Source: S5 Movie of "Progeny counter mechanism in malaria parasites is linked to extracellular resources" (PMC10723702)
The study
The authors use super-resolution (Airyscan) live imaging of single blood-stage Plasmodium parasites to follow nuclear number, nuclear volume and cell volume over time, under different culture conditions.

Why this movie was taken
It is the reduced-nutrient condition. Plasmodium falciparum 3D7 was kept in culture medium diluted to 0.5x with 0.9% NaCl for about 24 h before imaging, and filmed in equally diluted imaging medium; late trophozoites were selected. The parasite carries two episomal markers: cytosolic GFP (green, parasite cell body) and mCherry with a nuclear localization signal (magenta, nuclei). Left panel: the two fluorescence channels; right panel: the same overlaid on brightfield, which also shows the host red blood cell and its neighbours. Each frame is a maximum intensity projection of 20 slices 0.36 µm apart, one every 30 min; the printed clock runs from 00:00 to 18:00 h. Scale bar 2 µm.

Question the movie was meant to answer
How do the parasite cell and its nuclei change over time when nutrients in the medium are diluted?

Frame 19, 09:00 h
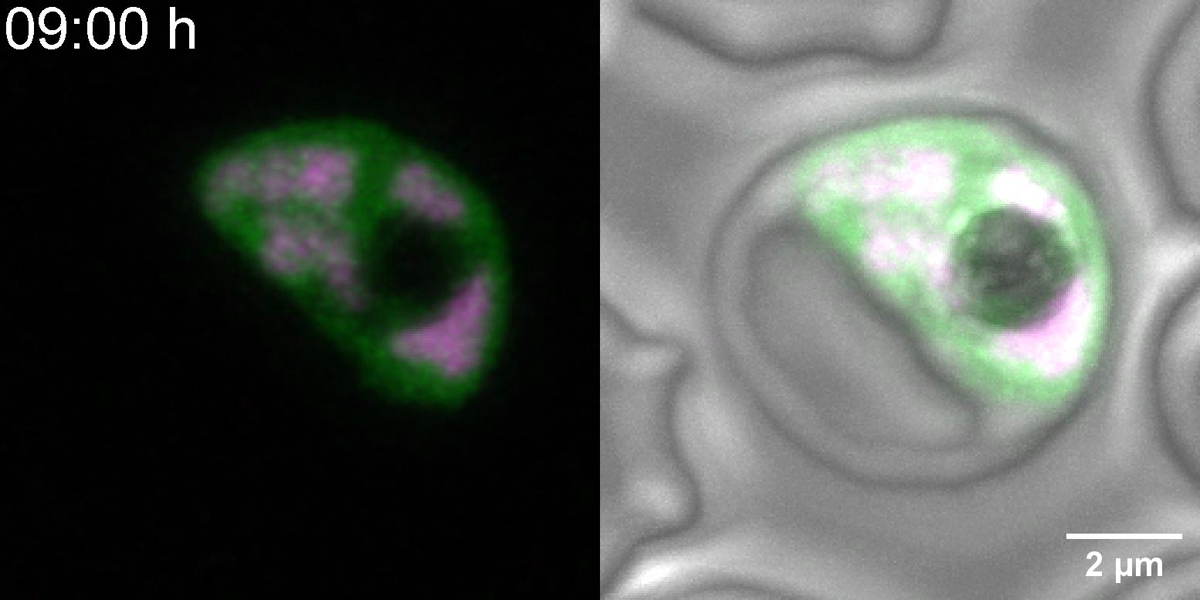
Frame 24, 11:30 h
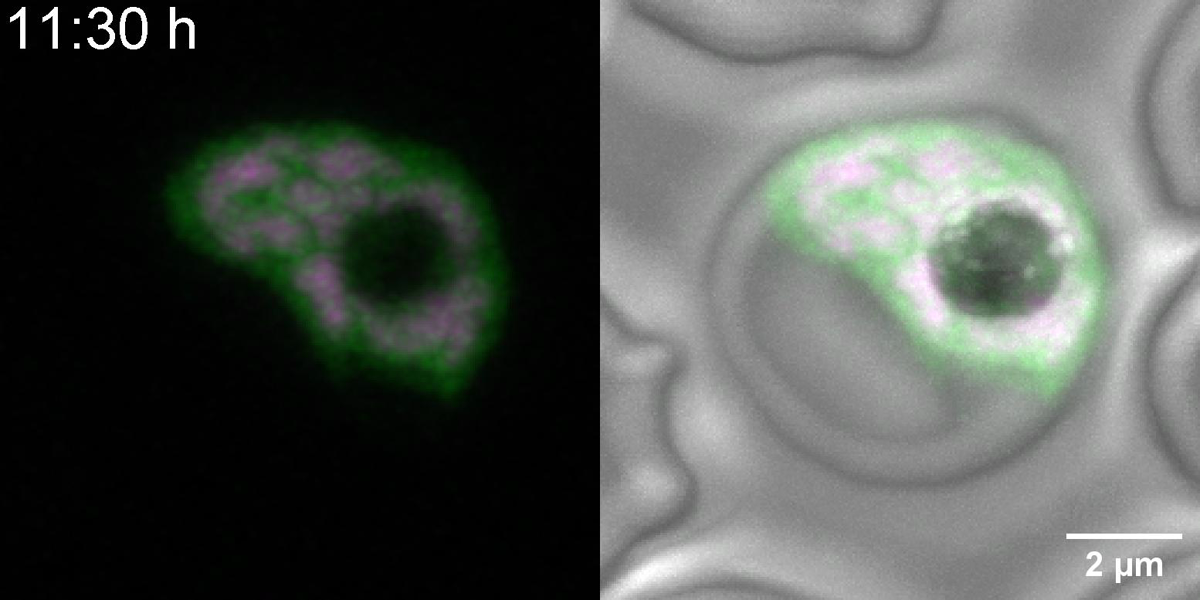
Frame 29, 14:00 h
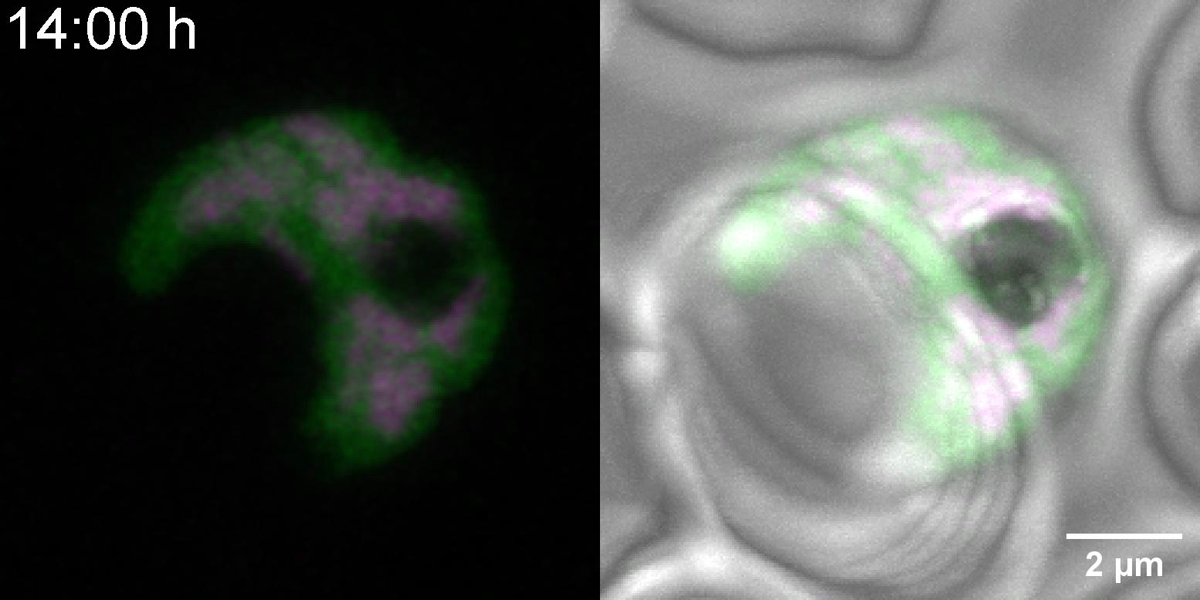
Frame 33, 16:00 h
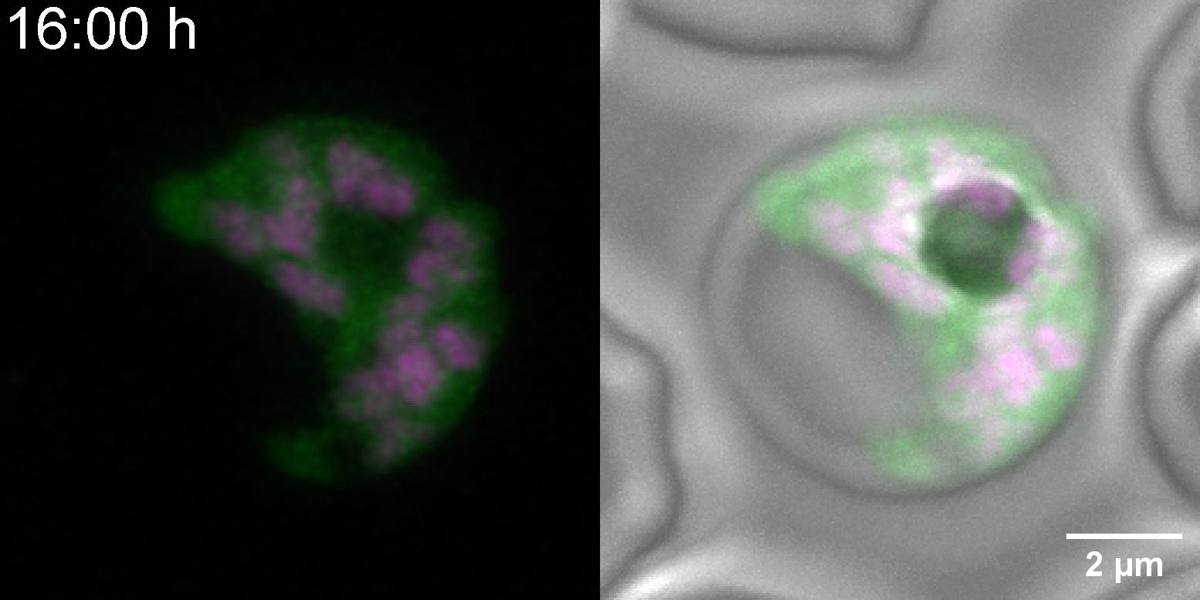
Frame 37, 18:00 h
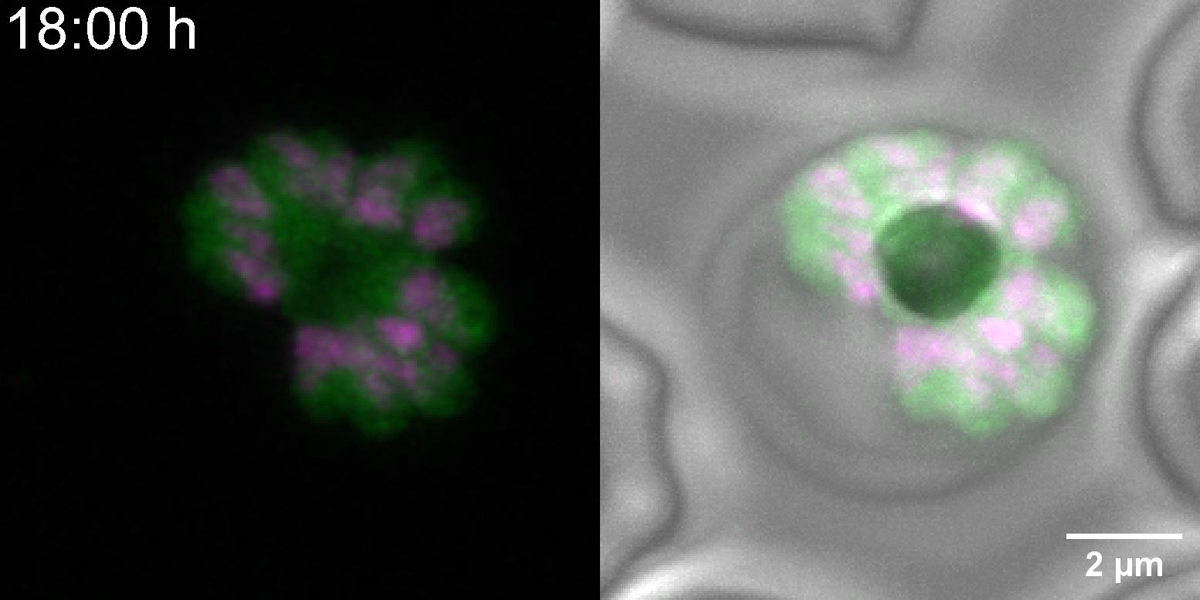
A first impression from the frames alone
The food vacuole loses its GFP-free appearance about two hours before buds appear. Seen: the vacuole is a nearly black hole in GFP through 13:30 and still GFP-poor at 14:00. From 14:30 GFP appears across it and persists through segmentation, while dense haemozoin stays in place and no nucleus clearly follows. Scalloping starts only at 16:30. Inference: cytosol most likely moves above or below the vacuole as the vacuole shrinks or detaches from the cell's upper or lower limit, an early step in forming a central residual body. GFP entry into the vacuole, or reduced haemozoin absorption, are alternatives. This could be an early visible sign that the cell is leaving its feeding phase.

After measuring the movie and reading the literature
Parasite's food vacuole seems covered before budding
In both malaria parasites that could be checked, the dark hole made by the pigment-filled food vacuole in the green cell body filled in over one to one and a half hours late in development, probably because cytoplasm came to lie over or under the vacuole.

The test that would settle this, GFP in single slices through the vacuole of these cells, cannot be run: only projections are published. The change itself is seen in 2 of 2 cells; its cause is inferred.

The malaria parasite digests haemoglobin in a food vacuole and stores the waste as dark pigment. Cytosolic GFP is kept out, so in S5 the vacuole is a dark hole in the GFP projection for hours. GFP over the pigment was 0.16-0.34 of cytosol from 04:30 to 14:00, 0.51 at 14:30 and 0.52-0.81 afterwards. The hole shrank from 3.1 to 0.9 square micrometres between 13:30 and 14:30 with the pigment footprint at 2.7. The rise is absolute with total GFP flat, and no nuclear signal follows over the measured core. Buds are clear at 16:30, 2-2.5 h later.

A red cell drifts across just as the hole fills, a real confound. But the fill outlasts it, and S4, in normal medium without such a visitor, rises from 0.28 to 0.75 between 12:30 and 14:00, with released merozoites seen at 17:00. So the change is not confined to diluted medium. Whether its lead time is fixed is untested.

A maximum projection is dark only where all slices are dark, so a thin sheet of cytoplasm above or below the vacuole is enough to fill the hole. The paper's figures fit: Fig 5A's projection at the end of nuclear division is filled, while S7 Fig's single slice at that stage, apparently from another cell, is GFP-poor at the vacuole. I favour cytoplasm over or under the vacuole (65%), then rotation or tilt (18%), shrinkage (10%) and GFP entry (5%).

Several measurements do not fit neatly. In S4 the pigment measured smaller at the step, the pigment may have moved inward, and the GFP dimmed again later (darkest point 0.26 at 16:30). In S5 the hole dimmed briefly at 11:00 and a dark spot persisted to the end.

That feeding is ending, or a residual body forming, was not tested. Electron microscopy sees cytostomes at mid-segmentation and already places the vacuole centrally and then in the residual body (PMC7302870). What remains new is live timing in two cells. The paper displays the change but the passages searched do not describe it; several plot figures were not opened. A live 3D data set (abstract only) was not checked.

Deciding step: read slices through the pigment in the authors' 62 stacks (29 normal, 33 diluted), aligned to the end of nuclear division.

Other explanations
1. Cell rotation, thickening or tilt, perhaps helped in S5 by the red cell crossing at 14:00-15:00: about 18%. For: the red cell arrives at 14:00 and the hole fills by 14:30; S4 changes outline and pigment position around its step and GFP later dims again. Against: GFP stays in S5 after the red cell leaves (15:30 on), and S4 has no such visitor. This is the same geometry with a less interesting cause.
2. Vacuole shrinkage, with cytosol entering its former space: about 10%. For: smaller measured pigment in S4 at the step. Against: pigment footprint steady in S5 at the step, and it already filled most of the hole (hole 2.4-3.1, pigment 2.3-2.7 um2 at 13:00-14:00).
3. GFP entering the vacuole lumen: about 5%. Against: S7 slice GFP-poor at t_end. Not excluded in the S4 and S5 cells.
4. Lower haemozoin absorption: about 1%. In S5 the pigment stays as dark in brightfield (0.44-0.56 of background at 12:00-14:00, 0.46-0.58 afterwards).
5. Bleaching, display scaling or noise: about 1%. Absolute GFP over pigment rises with total GFP flat.

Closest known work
PMC7302870 (opened by keyword passages) is nearest: 3D electron microscopy of P. falciparum schizonts. The food vacuole lies near the centre of the parasite mass, pushed to one edge, during segmentation, is central in fully segmented schizonts, and is held in the residual body with leftover cytoplasm. Same: late vacuole central and surrounded by parasite. Differs: fixed cells, no time course. Its cytostomes at mid-segmentation argue against feeding having stopped. Left as new: only the live timing and suddenness, in two cells.
PMC10727503 (opened by keyword passages): expansion microscopy atlas; food vacuole likely seen as a space lacking the cytoplasm marker aldolase; crystal ends in the residual body. No live timing.
PMC3374814 (opened by keyword passages): the vacuole is discarded each cycle; no such event in the passages read.
PMC11937545 (abstract only): live single-cell 3D Airyscan imaging of the whole cycle; could already contain this event, not checked.
PMC10372686 (abstract only): V-ATPase affects vacuole morphogenesis; not checked further.

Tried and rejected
A fixed-threshold pigment mask missed many frames and was replaced by a dark-disc search plus relative threshold. In S4 the tracker mislocated the pigment at frames 10-13, so those frames are not used. S4 hole area and edge distance are unreliable because the pigment often lies outside the cell mask; only its intensity ratio is relied on. Lateral centring was tested as the cause: no clear change at the step in S5, possible in S4. Constant pigment size was tested in both and held at the step only in S5. Tubulin movie S3 has too little cytosolic background to test covering. Figure files were not available to scripts, so S7 was judged by eye. PMC2519118 returned no text because I mistyped the id. Not possible: single slices of S4 or S5, a vacuole membrane or acidity probe, more cells.

